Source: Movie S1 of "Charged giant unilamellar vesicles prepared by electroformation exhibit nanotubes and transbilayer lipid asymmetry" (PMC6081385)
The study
The authors grow GUVs, cell-sized vesicles with a single lipid bilayer, from mixtures of neutral lipid (DOPC) and negatively charged lipid (DOPG or DOPS). There are no cells. In electroformation, a dried lipid film on an electrode is hydrated and swells under an electric field. They test how the preparation method affects vesicle shape and the distribution of lipids between the two leaflets.

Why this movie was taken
To look at the bilayers on the electrode itself while GUVs are growing, as part of asking how lipids might be sorted or exchanged between leaflets. It shows DOPC/DOPG (standard mix 8/2) under an AC field, 10 Hz, 630 mV RMS, at room temperature. Single panel; each frame is a maximum projection of confocal images at the electrode. Red is presumably lipid fluorescence; the dye is not stated for this movie (the paper's default is 1 mol% NBD-PG). The counter is hours:minutes since voltage was applied, 00:00 to 01:42, 52 frames, so about 2 min apart. Scale bar 100 µm.

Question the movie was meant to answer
What does the lipid layer on the electrode look like during GUV growth, and how, if at all, does its large-scale structure change over time?

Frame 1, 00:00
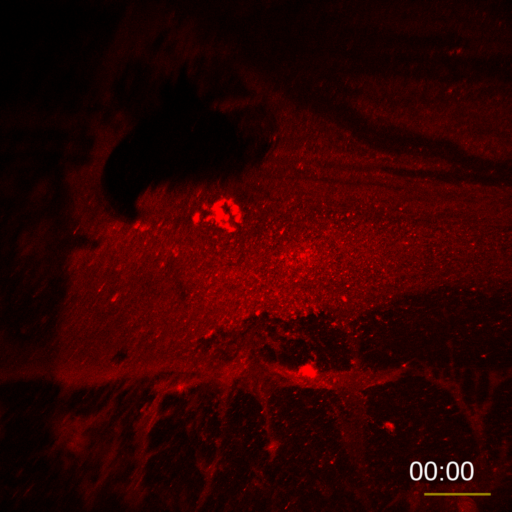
The system is a cell-free lipid film, mostly neutral DOPC with about a fifth negatively charged DOPG, lying on an electrode in water. Dried lipid generally forms stacks of bilayers. Water enters between them, and repulsion between charged headgroups helps the sheets separate. In other electroformation work, an AC field agitates the layers, probably through electro-osmotic flow and periodic stress, so that bilayers peel, bulge and fuse into GUVs. The experiment asks how the remaining film is organised while this happens, because bilayers that stay connected, tear or fuse could provide routes for lipid to redistribute between leaflets.

At voltage onset the film is already very uneven. A broad, finely granular sheet of lipid borders nearly lipid-free patches, one over 200 µm long, and branching strands extend from a denser ridge across thinly coated electrode. This pattern probably formed as the solvent dried and the film began to wet. If the fluorescence tracks lipid amount, the sheet holds more bilayers than the gaps, and the brightest clumps, up to about 70 µm across, are thick aggregates. No clear round GUV outlines are resolved, so swelling has either barely begun or is hidden in the grain, since the projection collapses height.

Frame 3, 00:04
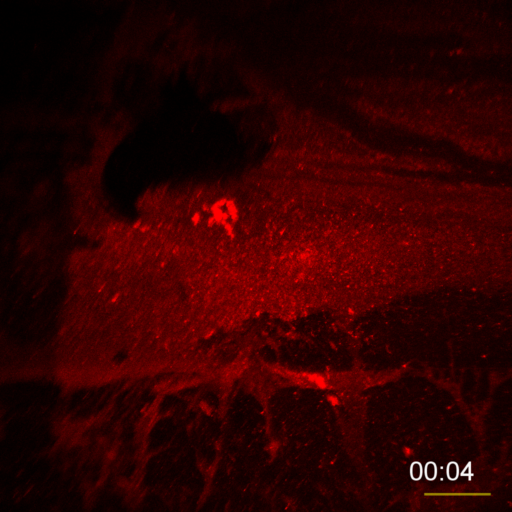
Within four minutes, the lipid separates into two populations: a film that stays bound to the electrode and looser aggregates that move over or along it. The sheet, its gaps and the branching strands keep their outlines, while several separate clumps travel about 20-50 µm, all in roughly the same direction, away from the sheet and past the ridge. The large aggregate on the ridge first stretches along this direction, then appears as two pieces, one still on the ridge and one beyond it. The cluster beside the large gap draws out a tail the same way, so it is probably partly anchored.

The shared direction suggests a slow flow dragging weakly attached lipid. A 10 Hz field should largely average out electrophoresis of charged lipid, so steady electro-osmotic flow or convection is more likely, though the movie cannot separate them. The clumps may lie above the film, because the projection hides height. No clear GUV outlines have appeared.

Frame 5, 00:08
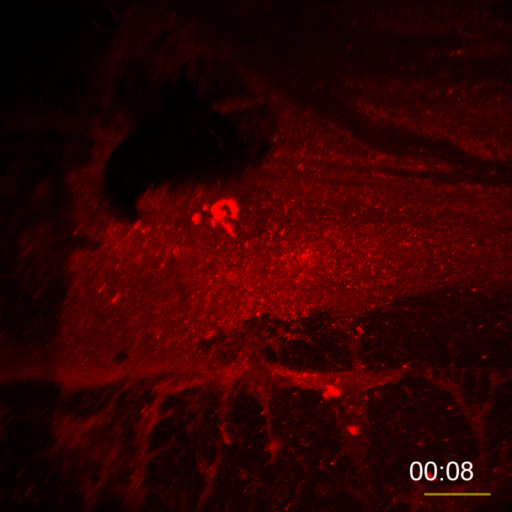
Lipid transport continues over a film that holds its large-scale shape, and the loose aggregates now differ clearly in mobility. The aggregate beyond the ridge travels about 55 µm in four minutes, and a smaller clump nearby covers a similar distance, ending drawn out along one of the strands. The aggregate on the ridge moves only about half as far, to the ridge's far edge. Each of the two large pieces keeps a nearly constant pace, which fits steady drag rather than sudden release. The slower one is probably held back by contact with ridge lipid, though a slower flow close to the electrode would look the same.

The cluster beside the large gap stays in place while its tail straightens downstream, supporting the idea that it is anchored. The ridge remains continuous after the aggregate slides along it, so that aggregate was probably resting on the film, not part of it. Sheet borders and gaps barely change, and no GUV outlines are resolved.

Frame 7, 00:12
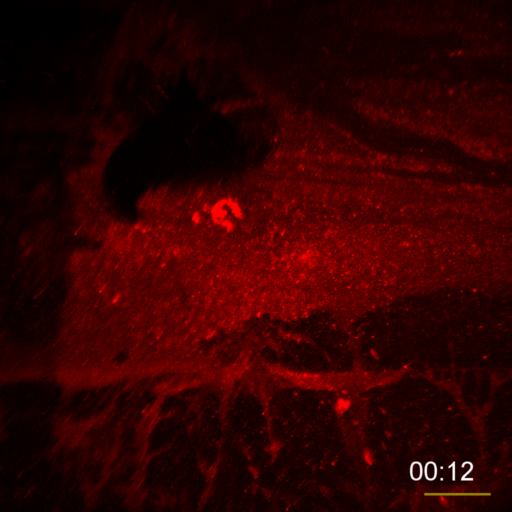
Flow keeps moving loose lipid over a film that holds its shape, and contact with the film now explains the differences in speed less well. The aggregate at the ridge moves just clear of its edge, yet keeps its pace of about 27 µm in four minutes; the one ahead covers about 46 µm. Ridge contact alone is therefore probably not what slows it. Slower flow near the electrode, or drag on the strand still beneath it, fits better.

The clump earlier drawn out along a strand moves on by nearly 70 µm, leaving the strand in place, so it was passing over it or only weakly attached.

The cluster beside the large gap stays put, but its tail shortens and its ring opens. With no obvious fragment downstream, the tail probably folded or retracted, so steady drag alone does not explain its shape. The ring is too thick and irregular to call a GUV, and no clear vesicle outlines are resolved.

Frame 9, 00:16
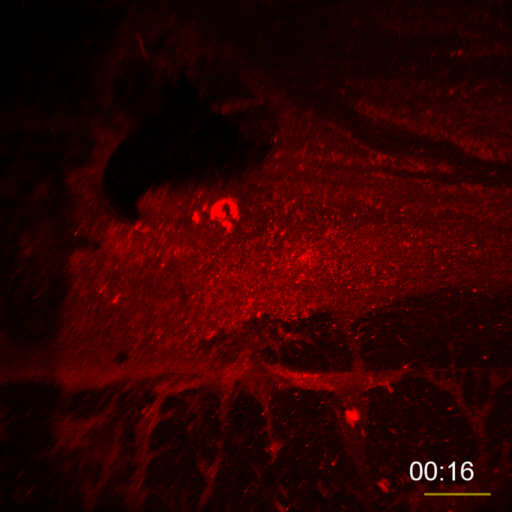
Flow keeps carrying loose lipid while the film beneath holds its large borders and begins to change texture. Since voltage was applied, the sheet's contrast on roughly the 10 µm scale has risen by about a quarter, so its fine grain is gathering into coarser spots that stay where they are. Early in-place swelling of the layers would do this, though no GUV outlines are resolved.

One small clump now tests whether the ridge holds lipid back. It approaches from the upstream side and crosses in four minutes, covering about 55 µm at nearly constant speed, so it probably rides above the film. The large aggregate still moves only about 23 µm, against about 49 µm for the piece ahead, so it is probably closer to the electrode or tethered to the strand beneath it. Thin lipid threads, possibly tubes or rolled bilayer, accompany the clumps over sparsely coated areas.

The anchored cluster's open ring curls inward until it nearly closes, favouring folding over tail loss. A fine strand between sheet and ridge looks shorter and fainter; it may be a loose filament shifting in the flow.

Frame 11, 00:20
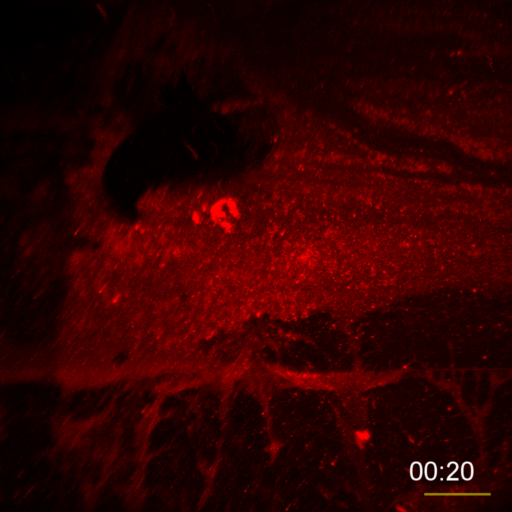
The flow carries differently sized pieces of lipid at very different speeds, while the bound film beneath stays put and its grain continues to coarsen. A thread crosses the large lipid-free gap, covering about 175 µm in four minutes. A small elongated fragment moves from the ridge to well beyond it, about 85 µm, and the compact aggregates manage only about 34 and 45 µm, all in the same general direction. The threads probably ride higher, where flow past a surface is faster, while large aggregates stay near the electrode. The projection cannot confirm their heights.

The slower large aggregate changes outline as it goes and has sped up from 23 µm over the previous four minutes. This weakens the idea of a firm tether to the strand beneath it; it may be tumbling or lifting into faster flow.

The first rounded spots about 10 µm across now stand out from the sheet, which fits small vesicles swelling in place, though their membranes are unresolved. The fine strand between sheet and ridge is again visible over most of its length, so its fading at 00:16 was temporary. The anchored ring hardly changes, and sheet, gap and ridge borders hold.

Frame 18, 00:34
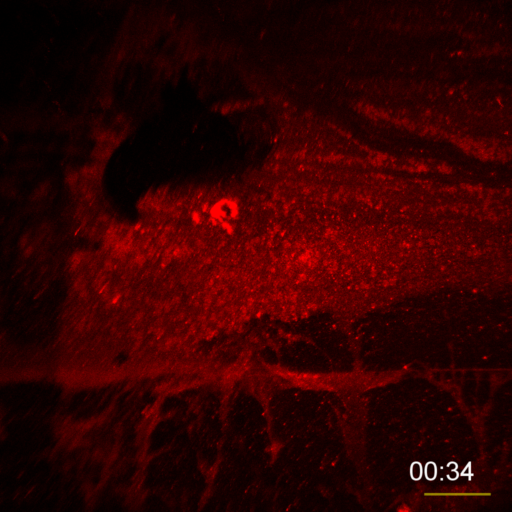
The sheet is turning from fine grain into mottled, rounded domains, while the flow carries the last large loose aggregate out of view. Contrast on roughly the 10 µm scale is now about 40% above its starting value in the central sheet, and domains beside the lipid-poor bands have brightened most. The spots grow where they already were, as expected if vesicles swell in place from the local lipid. Lipid gathering into thicker patches could look similar, since no membranes are resolved.

The aggregate drifts about 120 µm in 14 minutes at a nearly constant pace, close to the faster speed it had just reached. It has no visible tail and leaves the strand beneath it intact, which argues further against a tether and for steady drag. Threads still pass through, so loose lipid continues to arrive.

The fine strand between sheet and ridge now runs as a thin continuous filament to the ridge, around rounded, lipid-poor pockets that were already present; it has probably settled or tightened between fixed ends. The anchored ring is smoother and stays put. Sheet and large-gap borders hold, so growth inside the sheet is not closing the gap.

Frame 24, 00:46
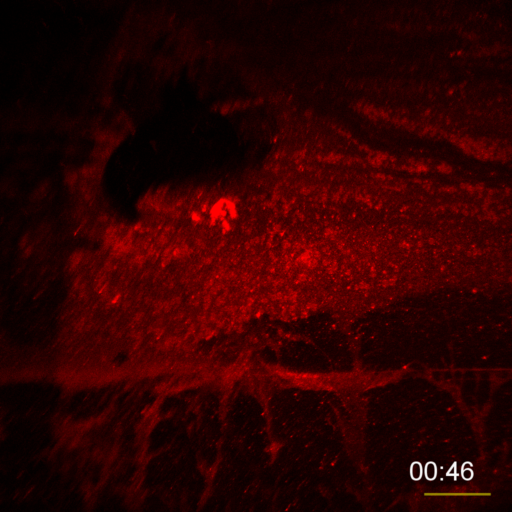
The bound film keeps its layout and its domains keep growing in place, while the anchored lipid ring begins to collapse on itself. The sheet's pattern is nearly the same as 12 minutes earlier, but its domains become larger and more distinct. This fits slow swelling of attached vesicles fed by the lipid beneath them; thickening multilayer patches remain possible, because outlines are still unclear.

The ring's centre stays open until about 00:42, then narrows within about four minutes, leaving a compact arch with a small notch while the cluster stays beside the large gap. A growing vesicle would be expected to round up and enlarge its interior, so this looks more like a thick multilayer strip folding and adhering to itself. A tilt of the ring could look similar in projection, and the sudden narrowing makes that more plausible.

The last large aggregate has left and no comparable one has followed, suggesting that the easily detached large pieces are mostly gone. Faint threads still cross the gap, so weakly held lipid has not run out. Sheet, gap, ridge and strands keep their outlines.

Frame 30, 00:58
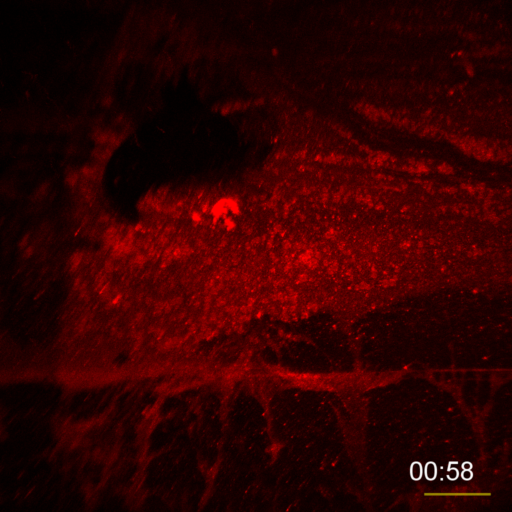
The film's layout is fixed, but the sheet is still coarsening: its bright domains keep their places and become rounder and larger. About 30 in the central sheet are now wider than 9 µm, against fewer than ten at the start, and several have dim centres with brighter rims about 4-5 µm from the middle. Attached vesicles swelling in place would look like this. No migration or merging of domains is resolved, so growth from lipid directly beneath is more likely than large-scale fusion, although the projection cannot show whether each domain is a closed single bilayer.

The anchored cluster continues its collapse. Its arch fills in further and its opening shrinks to a narrow, irregular notch beside a short lower lobe, with little movement across the sheet. This supports folding and self-adhesion, though tilting could still contribute.

Loose lipid has not run out: threads and small clumps drift upstream of the sheet, and faint threads still cross the large gap. The flow therefore persists while the sheet, ridge and strands hold their outlines, so it is not visibly eroding the film.

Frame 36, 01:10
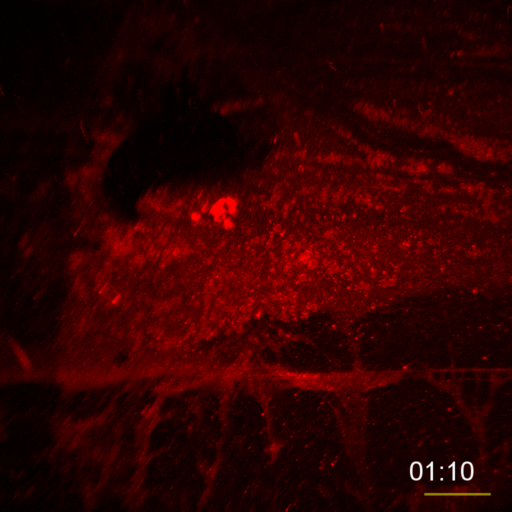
Bound and loose lipid stay separate: the sheet's domains hold their places, the anchored cluster keeps compacting, and the flow carries loose pieces over both. The number of large domains in the sheet no longer rises clearly, while their contrast against the lipid between them still increases slightly. If they are attached vesicles, growth is slowing, perhaps as local reserves run down or neighbours crowd each other. The large gap, ridge and strands do not visibly change.

The cluster's arch closes down on its lower lobe, leaving only a small, irregular pocket. Surface or line tension in thick, hydrated multilayers could do this, though a turn in projection remains possible.

A small fragment drifts about 135 µm downstream, onto the sheet's upstream part. It slows at first, then roughly doubles its pace as it elongates, probably by rising into faster flow or reorienting. An elongated piece about 50 µm long enters near the ridge only in the last few minutes, and more threads are scattered upstream, so loose lipid is still being supplied without visible loss from the sheet.

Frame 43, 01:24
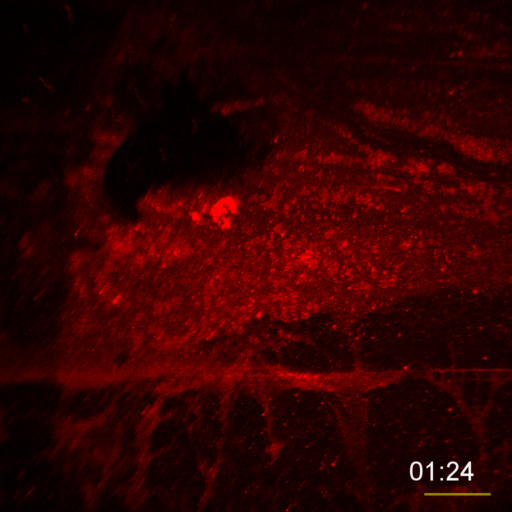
The bound film remains locked to the electrode while flow carries loose lipid over it. The elongated piece that reached the ridge by 01:10 crosses it and travels roughly 100 µm in each of the next two 2-minute steps, fading before it leaves. That is several times faster than the earlier compact aggregates and close to the pace of the thin threads, so it probably rides well above the film. The ridge shows no visible break or displacement after the crossing. Other threads remain upstream.

A thin bright line in the sheet, about 40 µm or slightly longer, does not drift with them. It has strengthened slowly in one place along what was a narrow lipid-poor band, so lipid is probably gathering or rolling up along this defect.

The anchored cluster consolidates slowly: its upper mass is nearly solid, while its lower lobe becomes more irregular.

The sheet's domains, gap and strands hold their places. Several domains remain ring-like, about 10-15 µm across, with little further enlargement, so attached vesicles appear to have nearly stopped widening. Their bilayers are still not resolved.

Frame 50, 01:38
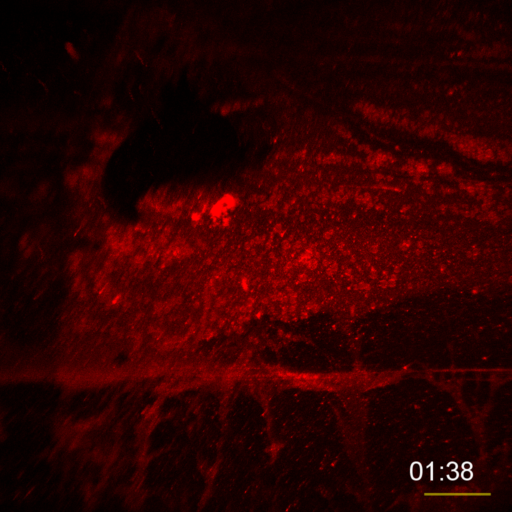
The anchored cluster, until now compacting in place, appears to feed the loose pool by shedding a piece. Its lower lobe lengthens downstream at 01:26, and by 01:28 a small clump lies separate beside a shortened lobe. The area of the bright cluster falls by nearly a fifth in that step and stays lower, which supports loss of lipid over a piece merely drifting across it. The clump moves about 75 µm over the next ten minutes, mostly at 6-9 µm per minute, much like the earlier compact aggregates, so it probably travels close to the film. Flow probably pulled out a weakly joined multilayer lobe until its connection failed. The upper mass stays anchored and nearly filled.

A larger clump arrives upstream and moves roughly 65 µm in two minutes, probably higher in the flow.

The bright line in the sheet keeps its place, as expected for lipid bound along a defect. Rounded domains, gap, ridge and strands hold their positions, and the domains show little further enlargement; their membranes are still not clearly resolved.

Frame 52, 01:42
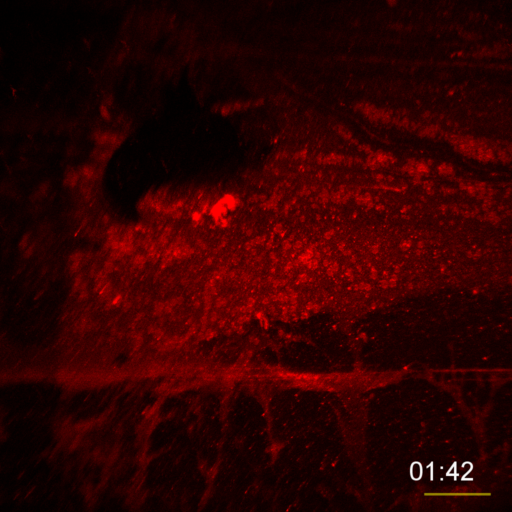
The loose lipid keeps drifting as the recording ends, and the film below keeps the layout it had at the start. The clump that probably came off the anchored cluster speeds up, covering about 60 µm in four minutes, roughly twice its earlier pace. At the sheet's border it overlaps a fixed bright grain, so its final hooked outline may be partly superposition. It is probably rising into faster flow, so it no longer clearly travels close to the film. The upstream clump slows from about 60 to 45 µm per two minutes near the large gap, perhaps by sinking or meeting slower local flow. The anchored cluster's underside becomes slightly more lobed.

Many sheet domains are rounded, about 10-15 µm across, some with dim centres, so packed, attached vesicles are the likeliest reading, with thickened multilayer patches not excluded. Over 102 minutes the sheet has coarsened while the large gap has stayed within about a tenth of its starting area. Vesicle growth within the film therefore does not heal its large defects on this timescale. Lipid exchange between leaflets would need finer-scale evidence.

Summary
This cell-free system is a hydrating DOPC/DOPG film. Water entry, headgroup repulsion and AC agitation are thought to separate its bilayers and swell them into GUVs. The film keeps its sheet, large lipid-free gap, ridge and strands from 00:00 to 01:42, while loose lipid drifts over it in a shared direction, probably carried by flow. Large aggregates move mainly until about 00:34; threads and smaller clumps pass throughout. An anchored cluster already has an open centre at 00:00, changes shape as a ring until about 00:42, compacts by 01:10, and appears to shed nearly a fifth of its area around 01:26-01:28.

Within this fixed plan the sheet coarsens continuously. Its fine grain begins to gather within the first 20 minutes, is mottled by 00:34, and includes many rounded domains by 00:58. After that the domains change little in size, reaching about 10-15 µm, and some have dim centres. They grow in place, without resolved migration or merging. This fits attached vesicles swelling from local lipid, although their membranes are not clearly resolved.

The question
Largely answered for structure. The lipid layer is a patchy, connected sheet with gaps, a ridge and branching strands, and its large defects do not heal while the film swells: the main gap stays within about a tenth of its starting area for 102 minutes and the wide lipid-poor band keeps its borders. Only a narrow crack becomes somewhat shallower, perhaps because swelling domains overhang it. What changes is local: the sheet's texture on roughly the 10 µm scale gains about 80% in contrast, about half of this by 00:34, and a fine strand beside the ridge shifts before settling as a continuous filament. The film is therefore not torn up or reorganised wholesale. The movie does not prove that each rounded domain is a GUV, because the projection hides height. It cannot show whether lipid moves between leaflets, which would need leaflet-specific labelling.

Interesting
1. The sheet coarsens, while puncta on the thinly coated electrode below the ridge stay small. Vesicle growth may need a local reserve of stacked bilayers. Coarsening is certain; the cause is a guess. Films of graded thickness, imaged as z-stacks with and without the field, would test it.

2. A thin, straight line extends from the ridge's end, very faint at 00:00 and roughly seven times stronger by 01:42. A weaker parallel line strengthens beside it, and others appear along the ridge. A parallel set suggests lipid gathering along electrode scratches or edges more than a single stretched tube. I am confident that they strengthen, but not of their identity. Reflection imaging of the electrode and FRAP along the lines would help separate these.

3. The anchored cluster compacts without obvious swelling, so thick aggregates may fold and self-adhere instead of making GUVs. Confidence is moderate, since tilting could look similar. Time-lapse z-stacks would test folding, and varying salt or DOPG fraction would test whether charge repulsion opposes adhesion.

